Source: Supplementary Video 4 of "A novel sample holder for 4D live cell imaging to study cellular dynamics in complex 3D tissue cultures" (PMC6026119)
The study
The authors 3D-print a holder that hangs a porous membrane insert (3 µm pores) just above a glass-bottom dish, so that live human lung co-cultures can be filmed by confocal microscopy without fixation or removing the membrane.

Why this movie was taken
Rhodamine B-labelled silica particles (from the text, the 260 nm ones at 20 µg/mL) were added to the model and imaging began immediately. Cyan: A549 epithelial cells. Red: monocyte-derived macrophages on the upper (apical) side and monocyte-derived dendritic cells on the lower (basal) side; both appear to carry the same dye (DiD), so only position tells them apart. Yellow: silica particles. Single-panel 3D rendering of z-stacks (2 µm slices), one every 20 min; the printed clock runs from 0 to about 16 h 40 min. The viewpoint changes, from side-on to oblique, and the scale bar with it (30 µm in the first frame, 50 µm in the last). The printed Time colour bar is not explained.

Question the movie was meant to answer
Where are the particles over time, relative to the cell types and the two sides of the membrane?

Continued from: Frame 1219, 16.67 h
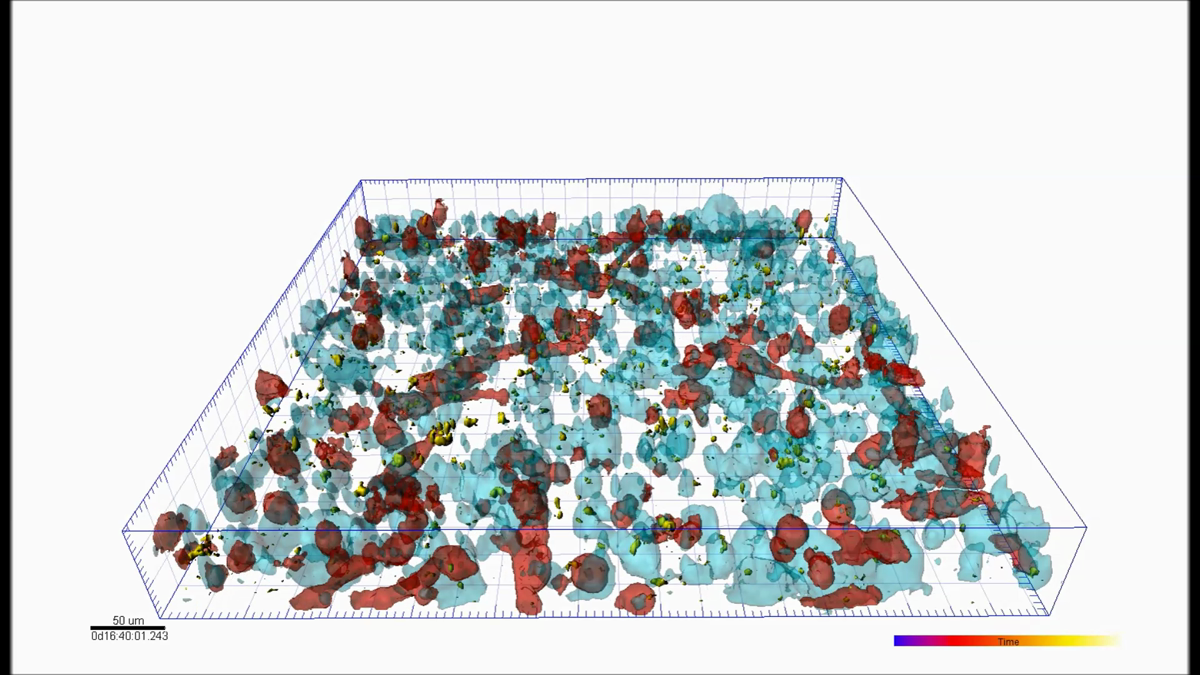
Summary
This co-culture models the air-blood barrier: A549 cells form a patchy epithelium, macrophages sit on and within it, and dendritic cells probably form the DiD-positive sheets and bulges at and below the porous membrane. The movie replays one recording from four views; times follow its printed clock. Silica was sparse at 0 h and built up slowly, roughly doubled between 5 h 40 min and 8 h 40 min, levelled off around 10 to 11 h, then more than doubled again by 16 h 40 min. By 8 h 40 min clusters were spread through the epithelial layer, many outside DiD-positive cells. Settling, aggregation and endosomal concentration in A549 cells could all contribute.

Macrophages changed shape throughout. One carried or held silica from about 6 h 40 min, while another met clusters repeatedly without clearing them. One large aggregate appeared at 2 h 20 min and recurred near the same place until at least 16 h, so its absences were probably lapses in detection. From about 10 h silica collected at the membrane, becoming abundant there by 15 h 40 min, with very little clearly beneath. Presumed dendritic cells bulged, separated and reconnected throughout. By 16 h 40 min silica dotted the whole culture, and many DiD-positive cells had become rounder.

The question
The movie answers this partly. Detectable silica is first on and within the epithelial layer (0 h side views with and without A549), still there and mostly outside macrophages at 8 h 40 min (without A549), and later also along the membrane. The epithelial layer still holds the larger share at 16 h 40 min. Association with macrophages is well supported (close view, 6 h 40 min to 8 h 20 min), but internalisation is not proven. Sparse basal passage is possible rather than shown: the side view has isolated specks below the membrane at 10 h 40 min and 14 h, each seen once, and signals on the tops of bulges by 15 h 40 min. The close view does not add to this, because it looks slightly down on the membrane and nearer silica appears lower. Dendritic uptake and particles below detection remain unresolved.

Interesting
Presumed dendritic cells remodel before clear basal silica appears: a sheet divides from 2 h 20 min and is bridged by 4 h, and cells later round up. This is probably not a particle response, since in the companion film whose caption lists no particles (Supplementary Video 2) separately labelled dendritic cells also drew in and thickened. I am fairly sure of the remodelling, less of its cause; normal sampling behaviour or the imaging could drive it. Filming matched wells with and without silica, with varied light exposure, would test this.

The nearest apical macrophage returns to silica around 9 h 20 min and 11 h 40 min, then withdraws, leaving clusters outside. It may fail to engulf large aggregates, or the silica may lie inside unlabelled or hidden cells. My confidence is moderate. Faster imaging with a membrane dye and pH-sensitive particles, with and without cytochalasin D, would separate contact from uptake.

The epithelium has gaps at 0 h, and some remain at 16 h 40 min. They could be routes to the membrane, but dim cells may fill them, so confidence is low. Labelling all membranes and ZO-1, adding fluorescent dextran and mapping membrane-level silica against gaps would test this.

